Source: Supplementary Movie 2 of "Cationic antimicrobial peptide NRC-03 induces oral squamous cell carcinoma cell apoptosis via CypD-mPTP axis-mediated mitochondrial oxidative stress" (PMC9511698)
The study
The authors treat cultured oral cancer cells (CAL-27, SCC-9) and normal human oral keratinocytes (HOK) with NRC-03, a positively charged 26-residue antimicrobial peptide of the pleurocidin family, derived from winter flounder skin mucus, and test what it does to each cell type.

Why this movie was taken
It is the normal-cell half of a pair; Movie 1 shows CAL-27 cancer cells. The cells here are HOK (label at top right), given 45 µg/ml NRC-03 tagged with the red dye TRITC. Red reports the peptide; blue is Hoechst 33342, marking nuclei; the grey background appears to be a transmitted-light image of the cells. Single panel, live confocal microscopy, one image every 30 s for about 1 h according to the paper. The printed clock runs from 6:38:41 to 7:38:35 AM. Scale bar 50 µm.

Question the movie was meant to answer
Does the labelled peptide get into normal oral keratinocytes, and if so when, where and how much, and does the cells' appearance change over the hour?

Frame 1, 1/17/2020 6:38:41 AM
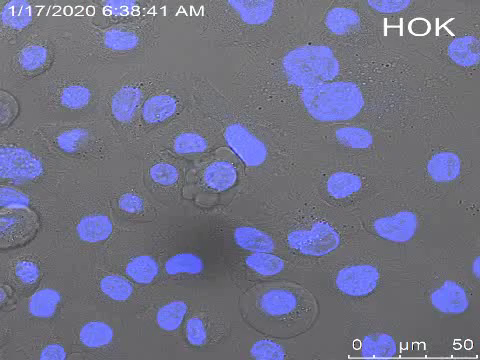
These normal oral keratinocytes come from the lining epithelium of the mouth and grow here as a flat sheet attached to the dish. Each cell's plasma membrane is the barrier under test. NRC-03 is positively charged, and peptides of this kind bind negatively charged lipids and surface sugars, then may disrupt the membrane or be taken up by endocytosis. Healthy cells keep most anionic phosphatidylserine on the inner leaflet, whereas many cancer cells expose more of it, which is one proposed basis for selectivity. TRITC will show where the peptide goes, but not by which route it enters.

At this point the cells show no clear peptide signal at their edges, in the cytoplasm or in the nuclei. Most are well spread, with faint borders, smooth oval nuclei and fine perinuclear granules, probably vesicles or other organelles. Hoechst crosses intact membranes, so labelled nuclei do not indicate damage.

The culture is already uneven. Two very large nuclei lie against each other, perhaps in one binucleate or polyploid cell, and another nucleus is deeply indented. One central cell is surrounded by rounded, bleb-like bulges, and a few others are rounded with sharp outlines, so they may be stressed or loosely attached. These features are the baseline for judging later changes.

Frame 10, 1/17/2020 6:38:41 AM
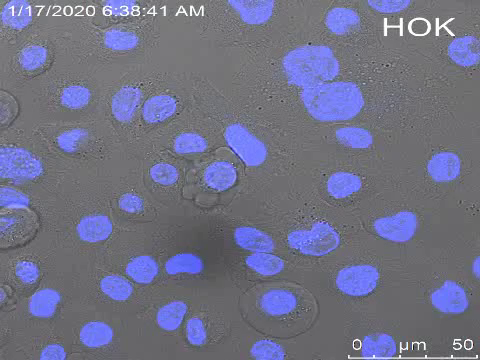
The keratinocytes have not changed: the clock still reads 6:38:41, so this is the same moment held on screen, not a new time point. The absence of clear TRITC signal in the cells therefore cannot yet be read as resistance to NRC-03, because no time has passed for the peptide to bind, cross the membrane or be endocytosed. The cell surrounded by bulges keeps the same outline, and its round nucleus remains intact. A very faint TRITC-like speck among those bulges is too weak to call bound peptide, but if this cell is already compromised, it is a likely place for early uptake to appear.

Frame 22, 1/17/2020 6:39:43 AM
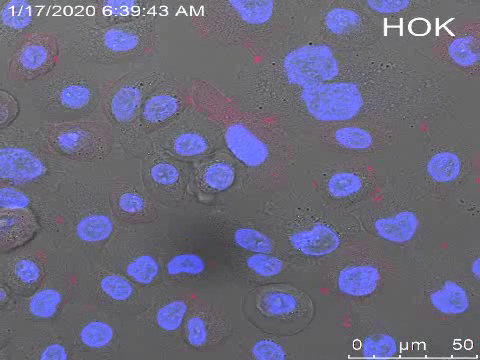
NRC-03 has reached the keratinocytes and begun to associate with them, within about a minute of the first image. Isolated TRITC specks appear first, along with a faint patch on the elongated cell process beside the long, smooth nucleus. About 30 s later that patch is stronger, and a weak haze outlines the bodies of several other cells while their neighbours stay almost unlabelled. Such speed fits electrostatic binding to surface sugars and anionic lipids. Endocytosis usually takes minutes to build up, but rapid entry through the membrane remains possible, because in cells this flat surface and cytoplasmic peptide overlap. The bright foci near cell margins are probably clustered peptide on membrane, matrix or debris.

The rounded cell with a sharp outer rim draws in before it carries visible peptide. In the first 30 s its outline narrows from about 31 to 28 µm and its Hoechst area falls by a quarter to a third, whereas most nuclei change little. It is probably losing volume and beginning to condense, although focus and brightness also shift at this step.

The other nuclei remain free of obvious TRITC, and most cells stay spread. The blebbed cell's bulges look less distinct, though focus could contribute. That cell shows little peptide, so my suggestion that it would label early is not supported: visible stress alone does not predict binding here.

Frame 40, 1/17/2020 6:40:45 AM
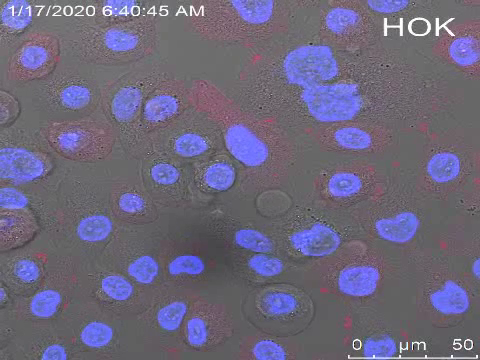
The keratinocytes are now taking on NRC-03 as a population, and some show the first change in their surface. Over one minute the TRITC haze strengthens in cells already labelled and appears in many neighbours, mostly as a fine-grained signal across the cell body. This fits peptide starting to enter the cytoplasm, though surface binding could still contribute. A few nuclei show faint TRITC-like spots, too weak to call nuclear entry.

A smooth, round bleb appears by 6:40:14 near the cell with dark perinuclear granules and enlarges by 6:40:45; another rises beside a labelled cell's nucleus. Such pale balloons probably form where membrane detaches from the actin cortex and fluid pushes it outward, perhaps because peptide has made the membrane leaky to ions and water. Their weak TRITC suggests they hold mainly fluid, with few peptide-binding structures.

Labelling stays uneven: the rounded cell with a sharp outer rim and the originally blebbed cell remain almost peptide-free. Most cells stay spread.

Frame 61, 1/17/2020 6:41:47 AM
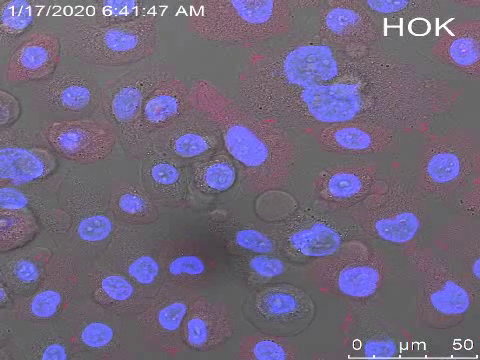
More of the sheet is losing tight control of its cell surface as NRC-03 keeps accumulating. The pale bleb near the granule-filled cell swells from roughly 14 to 16 µm, mostly in the first 30 s and then more slowly, without retracting. The bleb beside the labelled cell's nucleus also persists, and smaller ones become visible around several other cells, including beside the paired giant nuclei. Ordinary blebs in other cells usually retract within a minute or two as actomyosin rebuilds beneath them, so continued swelling would fit water entry through a leaky membrane, though this is not measured here.

TRITC now stipples the broad cytoplasm around the giant nuclei and strengthens in several neighbours, so delayed labelling did not mean exclusion. Faint TRITC spots over two nuclei are clearer. These could be peptide bound to nucleolar RNA, or peptide on the membrane above. The rounded, sharp-rimmed cell remains nearly unlabelled, and most cells remain spread.

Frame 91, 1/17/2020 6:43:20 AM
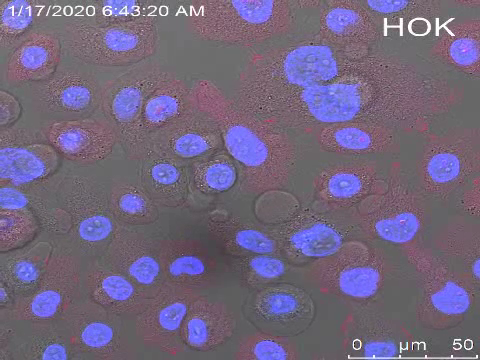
NRC-03 now appears to be getting past the cytoplasm in a few keratinocytes. In the oval cell beneath the giant nuclei, one faint nuclear TRITC spot grows into a distinct focus, and in the kidney-shaped nucleus a small streak emerges by 6:42:49 and strengthens by 6:43:20. Both stay compact while the surrounding nucleus remains weak. This favours peptide inside the nucleus, probably bound to RNA-rich, negatively charged nucleoli, over peptide merely lying on the membrane above, although no nucleolar marker confirms it. If so, some peptide has crossed the plasma membrane and reached the nucleus within about five minutes, making slow endosomal delivery alone less likely.

Blebbing is spreading as the largest bleb slows: that one gains only about 1 µm, perhaps because water entry is nearing balance or its membrane is taut. Smaller blebs emerge or enlarge around the cell with the round nucleus, and another balloons from a cell near the edge of the field. The rounded, sharp-rimmed cell still holds little TRITC. Most nuclei keep their shape, and most cells remain spread.

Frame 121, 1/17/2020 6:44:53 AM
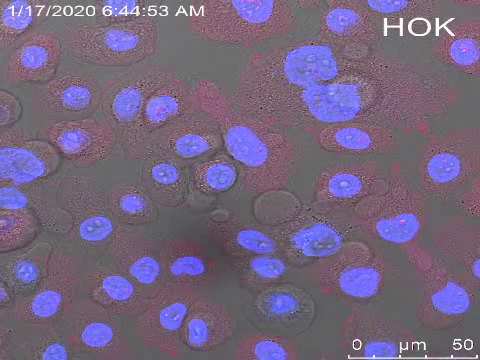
The sheet has moved into slower accumulation: NRC-03 keeps building up inside keratinocytes that already hold it, while few new cells are recruited. The round-nucleus cell that began with blebs is catching up, as TRITC deepens in a grainy crescent beside its nucleus. That corrects my view of it as nearly peptide-free. The peptide there is probably bound to crowded vesicles or organelle membranes, though trapping in endosomes would look similar.

Compact TRITC foci persist in the oval and kidney-shaped nuclei, and faint ones are emerging in a few others, including the bean-shaped nucleus. Lasting in one place favours binding to a fixed structure, such as the nucleolus, over passing vesicles.

The largest bleb widens by less than 1 µm, and the small one nearby becomes rounder and sharper. Neither retracts, so the cortex is probably not being rebuilt beneath them. In the granule-filled cell beside that bleb, the notch in the deeply indented nucleus has largely filled out, which would fit fluid entering the same cell. The rounded, sharp-rimmed cell stays weakly labelled, and its nucleus remains smaller than at the start. No nucleus fragments and cells stay attached, so peptide entry has not yet meant visible collapse.

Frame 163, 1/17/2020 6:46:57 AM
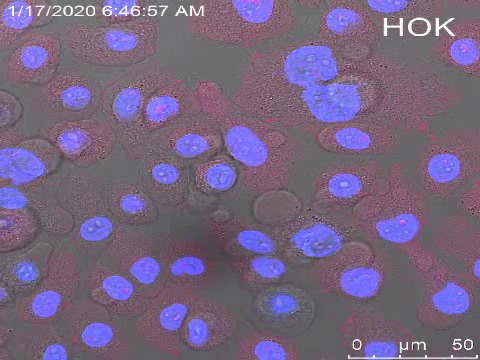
Peptide accumulation in the keratinocytes is slowing but not finished: average cytoplasmic NRC-03 rises by about a tenth over these two minutes, while one of the two cells beside the sharp-rimmed cell, a late starter, gains about half again. Surface blebbing continues at new sites. The largest bleb hardly widens, so the pressure driving it is probably now balanced by membrane tension or by equalising solute levels. It still does not retract, and a slight TRITC tint in its interior may mean peptide is slowly entering it or coating its membrane. Beside the long, smooth nucleus, a small, rounded bulge becomes distinct within strongly labelled cytoplasm, suggesting that cortex-membrane attachment is still failing locally.

Compact TRITC foci keep their places in the oval, kidney-shaped and several other nuclei, with the one in the bean-shaped nucleus more distinct. This supports binding to a fixed nuclear structure, probably the nucleolus, but TRITC does not fill whole nuclei. The sharp-rimmed cell remains weakly labelled, and its Hoechst signal shrinks further toward a compact core, so this cell is probably condensing rather than swelling. Other nuclei keep their outlines and cells stay attached: most can hold peptide and blebs for eight minutes without visible collapse, though that does not establish that they remain viable.

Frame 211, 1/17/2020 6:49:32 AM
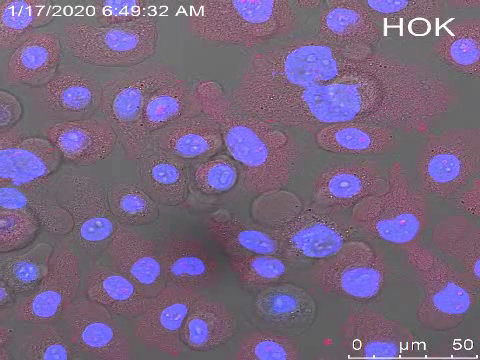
The keratinocytes are still slowly gaining NRC-03, by about a tenth on average over these two and a half minutes, with late starters catching up most, and the cell surface keeps giving way at separate sites. The strongly labelled process near the long, smooth nucleus now carries a rounded, pale-rimmed cap at its tip, which emerges gradually, and the bulge beside that nucleus gains a clearer edge. The membrane is probably still coming off its actin cortex locally even as peptide loading slows, so blebbing may follow from damage or ion imbalance already set up rather than from fresh uptake.

The largest bleb widens by less than 1 µm and neither bursts nor retracts, which continues to suggest a near pressure balance without cortical repair. Compact TRITC foci stay put in the kidney-shaped and bean-shaped nuclei, with no spread through the nucleoplasm. The sharp-rimmed cell stays weakly labelled while its nucleus contracts a little more. A bright TRITC speck that appears outside the nuclei near the scale bar is probably a peptide aggregate or labelled debris, not uptake.

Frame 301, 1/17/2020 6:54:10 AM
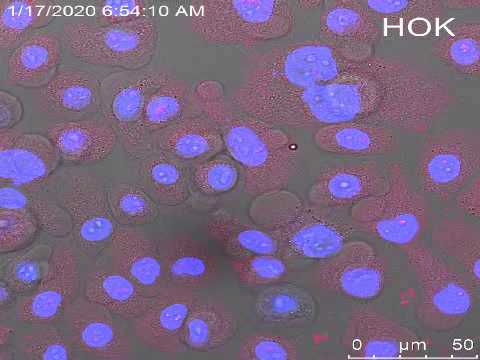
The keratinocytes' internal NRC-03 load has levelled off over these four and a half minutes, while their surface keeps loosening and peptide collects outside them. TRITC in the cytoplasm hardly changes, so binding sites may be near saturation, or entry may be balanced by loss. Compact foci stay put in the kidney-shaped and bean-shaped nuclei, without spreading. A smooth, pale rim has gradually ballooned from the cell on the outer side of the closely paired nuclei, and several other cells have clearer edges, which fits slow swelling, though focus could add to it. The largest bleb still neither bursts nor retracts.

In the cell-free gap near the kidney-shaped nucleus, a small TRITC deposit appears by 6:51:04 and grows into an irregular cluster; the one near the scale bar also shifts and changes shape. These are probably aggregates of peptide, perhaps with anionic material shed by leaky cells, and should not be counted as uptake. The sharp-rimmed cell remains weakly labelled, and nuclei keep their shape.

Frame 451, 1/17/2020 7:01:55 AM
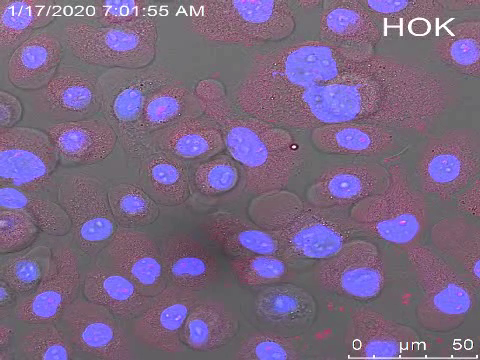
The keratinocytes' average NRC-03 load has stopped rising while many swell slightly, so uptake and surface damage now seem largely uncoupled. Mean cytoplasmic TRITC falls only about 3% over nearly eight minutes, but cells diverge beneath that average: a granular cell near the kidney-shaped nucleus, at the edge of the field, and the cell with one large, bright nucleolus-like body begin to dim, while the small granular cell at the opposite edge still gains. Release, dilution by swelling or focus could explain the early losses. The compact foci in the kidney-shaped and other nuclei neither spread nor move. Smooth edges become clearer around the giant-nuclei cell, the oval cell beneath it and the process cap beside the long, smooth nucleus. The largest bleb may widen slightly. Gradual water entry through leaky membranes is probable, though a small focus change could sharpen the edges too.

Outside the cells, labelled material keeps rearranging. The deposit in the cell-free gap changes shape, smaller specks gather nearby, and one beside the kidney-shaped cell appears and is later gone. By 7:00:22 a thin, TRITC-speckled strand lies near that cell's pointed process, perhaps a retraction fibre or shed membrane. Such movement suggests loose aggregates rather than uptake. The sharp-rimmed cell stays weakly labelled with a small, compact nucleus, and no nucleus visibly fragments.

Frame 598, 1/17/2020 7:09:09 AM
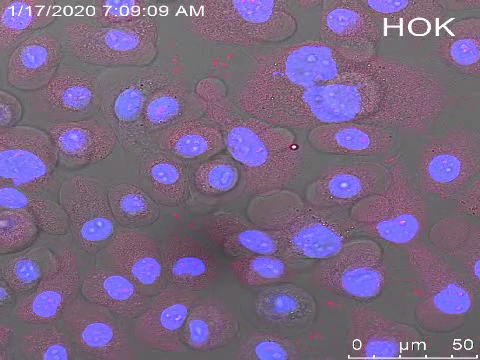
The keratinocytes have begun to lose TRITC signal slowly, about 5% on average over seven minutes, while their surfaces continue to yield, so the damage runs on without net uptake. The loss is uneven: the granular cell at the field edge and the cell with one large, bright nucleolus-like body dim by more than a tenth, while the kidney-shaped cell barely changes. Peptide escaping through leaky membranes, or dilution as cells swell, would fit, though bleaching or focus may add to it. The largest bleb broadens by perhaps half a micrometre, and the oval cell beneath the giant nuclei also extends its smooth margin slightly. At the edge of the field, beyond the kidney-shaped nucleus, a diffuse pale area becomes a round, sharply bounded balloon. Slow water entry into regions with weakened cortical support is probable, though focus could sharpen that outline.

The compact TRITC focus in the kidney-shaped nucleus stays in place, still fitting fixed binding sites rather than general nuclear flooding. Most cells remain attached, and the sharp-rimmed cell is still weakly labelled with a small nucleus.

Outside the cells, the larger deposit near the scale bar disperses or drifts away, while new specks gather from about 7:04 in the gap near the process cap. This turnover supports loose, mobile peptide aggregates. The thin strand near the kidney-shaped cell also becomes less distinct.

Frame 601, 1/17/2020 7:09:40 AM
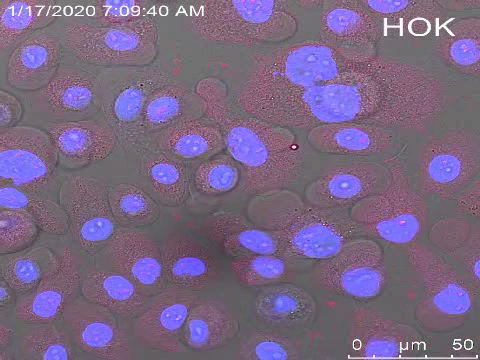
The keratinocytes do not visibly change over these 30 seconds: cytoplasmic NRC-03, the compact nuclear foci and the large bleb all hold steady. At the slow swelling of the last several minutes, roughly a micrometre in seven, growth over this interval would be too small to see, so this does not mean swelling has stopped. It does show that no cell abruptly ruptures, detaches or takes up a new burst of peptide.

Only material outside the cells moves. Most of the TRITC specks in the gap near the process cap fade or drift away without a matching gain in nearby cells, which again fits loose aggregates leaving the focal plane rather than being taken up. Beside the pointed process of the kidney-shaped cell, the thin strand is distinct again. Its earlier fading was therefore probably movement out of focus, not loss, as expected of a flexible retraction fibre or membrane thread swaying in the medium.

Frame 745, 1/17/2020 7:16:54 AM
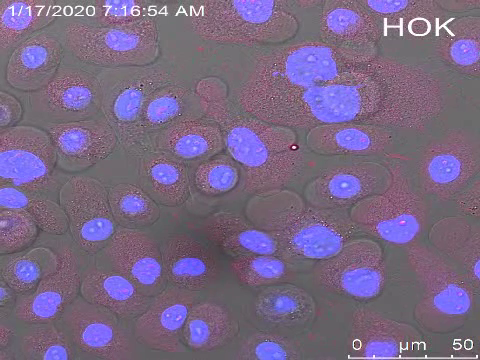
The keratinocytes lose NRC-03 signal gradually over seven minutes, by about 8% on average, while their surfaces yield a little further. The loss differs between cells: the granular cell at the field edge and the cell with one large, bright nucleolus-like body fall by about a fifth, one of the closely paired nuclei loses part of its TRITC focus, and the kidney-shaped cell's cytoplasm stays level. Cell-specific loss is less like uniform bleaching than like peptide leaking out or being diluted as cells swell, although differences in height and focus could mimic it. In the small granular cell beneath the paired cells at the left edge of the sheet, a pale bulge gains a smooth, rounded boundary. The largest bleb widens by one to two micrometres, and the balloon beyond the kidney-shaped nucleus has a sharper outline. Continued slow water entry is probable, but slight refocusing could contribute. No bleb visibly retracts or bursts.

The compact TRITC focus in the kidney-shaped nucleus stays in place without spreading, so long-lasting binding remains more likely than diffusing peptide.

Outside the cells, the thin strand swings through several angles, and TRITC lines much of its length from 7:12:46. A peptide-binding membrane thread or retraction fibre fits this better than a compact aggregate. The deposits near the scale bar disappear one after the other without neighbouring cells brightening, so they probably drift away. The sharp-rimmed cell remains weakly labelled.

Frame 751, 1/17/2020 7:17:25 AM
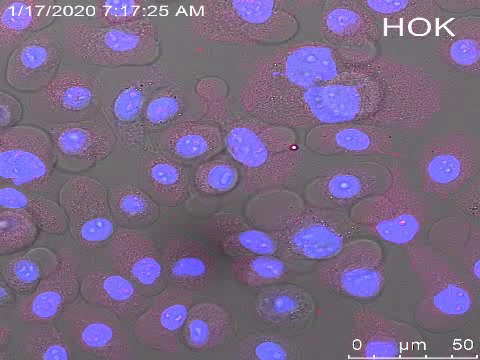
The keratinocytes show no clear change in membrane or shape in these 30 seconds: large blebs and nuclear outlines hold, and no membrane visibly gives way. TRITC drops by about 6% in one step across many cells at once, far faster than the slow decline before it. The balloon beyond the kidney-shaped nucleus and some nearby cytoplasm also look smoother and paler in blocky patches typical of video compression, so this step is not evidence of a burst of peptide leaving.

The compact TRITC focus in the kidney-shaped nucleus stays in place, while those in the oval cell beneath the giant nuclei and in one of the closely paired nuclei become fainter together, and a spot in the other paired nucleus brightens slightly. Simultaneous opposite changes in separate cells suggest a small focus or encoding shift more than peptide release.

Outside the cells, the TRITC-lined strand shifts again and now appears to run from the oval cell's tapered end. It may therefore be tethered to that cell, not to the kidney-shaped cell it lies beside, still fitting a retraction fibre or membrane thread. A loose speck in the nearby gap disappears without neighbouring cells brightening, as expected of drifting peptide aggregates.

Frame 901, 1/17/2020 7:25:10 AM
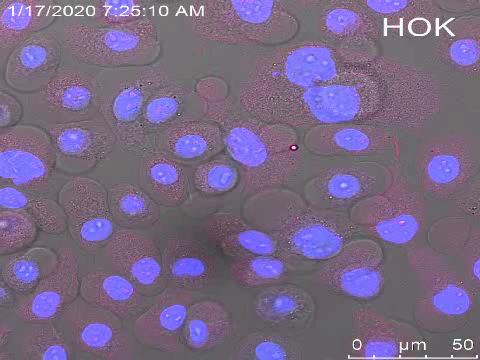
The keratinocytes go on swelling very slowly while their NRC-03 signal declines, by about 9% on average over nearly eight minutes. The granular cell at the field edge loses more than a third and the kidney-shaped cell less than a fifth, so the loss remains cell-specific; leakage through damaged membranes or dilution in swelling cytoplasm is probable, with bleaching or focus adding an unknown share. The largest bleb widens by perhaps one to two micrometres, and the pale bulge of the small granular cell at the left edge of the sheet and the margins of several other cells edge outward by less than that. Small gains at several sites fit continued water entry with little cortical repair, although focus may contribute at the smallest edges. No bleb visibly bursts or retracts.

The compact focus in the kidney-shaped nucleus holds its place. TRITC spots in the oval cell's nucleus recover only briefly and slightly, then stay faint, so gradual release may add to the abrupt dimming seen before.

The strand swings from nearly sideways to steep, keeping one end near the oval cell's tapered tip, which supports tethering there. Its TRITC fades and returns along the way, as expected if this flexible, peptide-coated thread moves through the focal plane.

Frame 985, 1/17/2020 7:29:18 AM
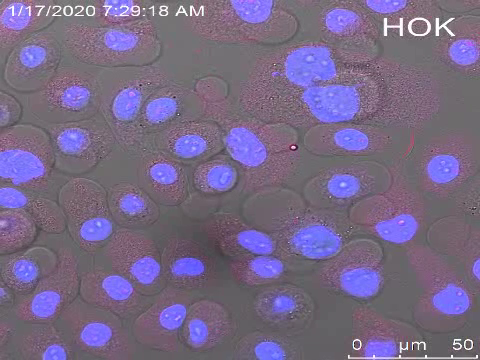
The keratinocytes keep their shape over four more minutes, while their NRC-03 signal falls by about 8% on average. The largest bleb neither bursts nor retracts, and any further swelling is too small to separate from focus. The compact TRITC focus in the kidney-shaped nucleus looks dimmer but is still fixed in place and shows no spread through the nucleus, whereas that in the oval cell's nucleus is now very faint. About 50 minutes in, loss of peptide signal exceeds entry, through release, dilution, bleaching or focus, and the cells stay attached. The sharp-rimmed cell's nucleus remains small and compact; the others keep their outlines, though this does not show they are viable.

The thread outside the cells dims in TRITC while its outline remains visible, then brightens again as it swings outward, so it probably moves through the focal plane without losing peptide. It ends clear of the oval cell's tip, with its lower end toward the kidney-shaped cell's pointed process. That weakens my claim that it is tethered to the oval cell; the kidney-shaped cell is again the likelier anchor, but no attachment is resolved.

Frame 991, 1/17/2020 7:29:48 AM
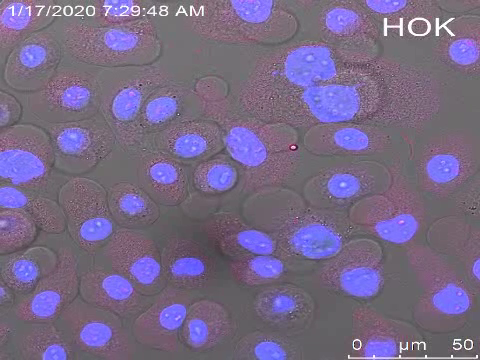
The keratinocytes do not visibly change over these 30 seconds: the focus in the kidney-shaped nucleus, the large blebs and the cell outlines all hold, and cytoplasmic NRC-03 falls by only about 2%, in line with its slow decline. Swelling at the earlier rate would be too slow to see here, so this shows only that no membrane abruptly gives way and no new burst of peptide enters.

The thread outside the cells reverses its slant and dims. Its upper visible end moves toward the oval cell while its lower end moves away, by a few micrometres, so neither visible end acts as a fixed anchor. That weakens my suggestion that it is held by the kidney-shaped cell: the thread may be free, or attached at a point outside the focal plane. Because its TRITC fades without neighbouring cells brightening, tilting out of focus is likelier than transfer of peptide into cells.

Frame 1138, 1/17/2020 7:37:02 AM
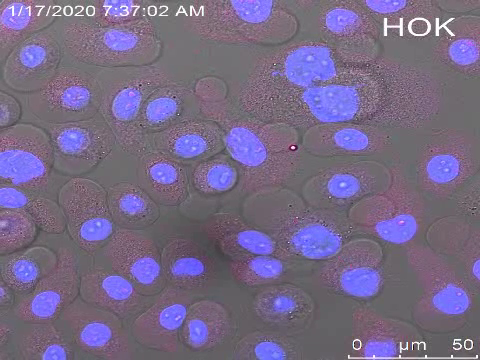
The keratinocytes end this stretch, nearly an hour in, with little change in shape but slightly less NRC-03 signal: it falls by another 5% on average while remaining spread through the cytoplasm. The compact TRITC focus in the kidney-shaped nucleus stays fixed, and most nuclear outlines hold. The largest bleb neither bursts nor retracts, and any further swelling is small. Durable binding at some sites without cortical repair still fits, but attachment and intact nuclei do not prove that these cells are viable.

A small dark granule over the largest bleb, beyond the granule-filled cell, becomes sharp from about 7:35. A similar granule has lain at this margin, going in and out of view, since the bleb first swelled, so it is probably one of that cell's perinuclear granules carried at the bleb's edge rather than new material, though debris on top would look alike.

The thread outside the cells keeps swinging between steep and nearly sideways, and its TRITC comes and goes. From about 7:35 it also travels out of its gap, past the neighbouring round nucleus and toward the outer margin of the giant-nuclei cell. A structure anchored near the kidney-shaped or oval cell should not move that far, so the thread is now more likely loose, perhaps shed membrane or a detached fibre coated with peptide.

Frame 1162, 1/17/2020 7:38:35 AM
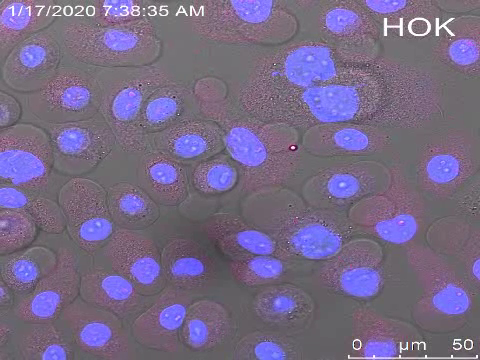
The keratinocytes finish the hour without further visible change in shape: NRC-03 stays spread through the cytoplasm at a level well below its earlier peak, the compact TRITC focus in the kidney-shaped nucleus remains fixed, and no bleb bursts or retracts. The dark granule over the largest bleb keeps its place. A particle free in the bleb's fluid should jitter or drift, so it is more likely stuck to the membrane or resting on it. The fine curved line that lies by 7:38:04 at the outer margin of the giant-nuclei cell is probably the drifting, partly TRITC-lined thread, which had been moving this way, and not a new fold of that cell.

Over the hour, most of these normal cells acquired peptide within minutes, mainly in the cytoplasm and apparently at a few nuclear sites. The signal peaked about a quarter of an hour in, then fell by some 40% on average, very unevenly between cells, while their surfaces blebbed and swelled slowly. One rounded cell shrank and condensed its nucleus instead. Most stay attached with intact nuclear outlines, but without a viability dye or untreated cells here, neither their survival nor the cause of blebbing is settled.

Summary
NRC-03 is positively charged and probably first binds anionic surface sugars and lipids. At 6:38:41 these keratinocytes show no clear TRITC; weak signal appears within about a minute. By 6:43:20 most contain granular cytoplasmic signal, and a few nuclei contain compact foci. The average peaks about 16 to 18 minutes in, near 6:54 to 6:57, then falls steadily by about 40% to 7:38:35. The fall is uneven: one granular cell at the field edge loses about four fifths, the kidney-shaped cell about a third, and some cells almost nothing. Uniform bleaching would not do that alone; leakage, dilution by swelling, and cell height or focus are likely contributors.

Surface damage outlasts uptake. Blebs appear by 6:40:14, and many cells later gain smooth, rounded margins. The largest bleb widens from about 18 µm at 6:43:20 to 21 µm at 7:01:55 and 26 µm at 7:38:35, never retracting. Ordinary blebs stop expanding within about half a minute and retract over one to two minutes [PMC4632591], so leaky membranes admitting water, with little cortical repair, would fit. Most cells stay attached and no nucleus fragments, but one rounded cell's nucleus condenses, and survival is untested.

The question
The movie answers this partly. Peptide very probably enters most normal keratinocytes: association starts by 6:39:12 to 6:39:43, spreads at 6:40:45, and is widespread at 6:43:20, mainly in the cytoplasm, with compact signal over some nuclei. Without a membrane marker or optical sections, surface-bound peptide cannot be fully separated from internal peptide. "How much" is only relative: it rises steeply for five minutes, more slowly for ten, then declines. Appearance clearly changes, through blebs and swollen margins at 6:43:20, 7:01:55 and 7:38:35. Without untreated cells, NRC-03 cannot be proved to be the cause. In the companion CAL-27 movie, peptide fills whole nuclei of the outer cells and the signal does not decline, but brightness there jumps about fourfold in a single time step, possibly a change of settings, so amounts cannot be compared. In other work NRC-03 spared fibroblasts but killed normal mammary epithelial cells [PMC3262215], so entry into normal epithelial cells is not surprising.

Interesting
1. The weakly labelled, sharp-rimmed cell contracts while neighbours swell. Its outline narrows from about 31 to 28 µm and its Hoechst area falls by a quarter to a third in the first 30 s, before it carries visible peptide; the nucleus then shrinks more slowly to a compact core and the rim fades. It may have been dying already, or be a differentiated cell with few peptide-binding sites. The nuclear shrinkage is fairly certain, its first step less so because focus also shifts there, and the cause is unknown; test with viability dye, annexin V and differentiation markers.

2. The deeply indented nucleus, in the cell beside the largest bleb, loses its notch by about 6:45 and then enlarges slightly, and round internal structures, probably nucleoli, become clearer in many nuclei by 6:43:20. Ion or water influx may alter nuclear volume and chromatin. I am moderately confident, since focus could contribute; test with a lamin or histone reporter, three-dimensional imaging and osmotic controls.

3. The compact TRITC focus persists in the kidney-shaped nucleus, while those in the oval cell beneath the giant nuclei and in one of the paired nuclei fade, partly in one step at 7:17:25 shared by several cells and so probably focus or encoding. A spot in the other paired nucleus brightens late, and some prominent nucleolus-like bodies never label clearly. Peptide may bind nucleolar RNA, with differing access or retention. Persistence is clear, nucleolar location only probable; test with fibrillarin co-labelling, RNase treatment of fixed cells, photobleaching recovery and a TRITC-only control.

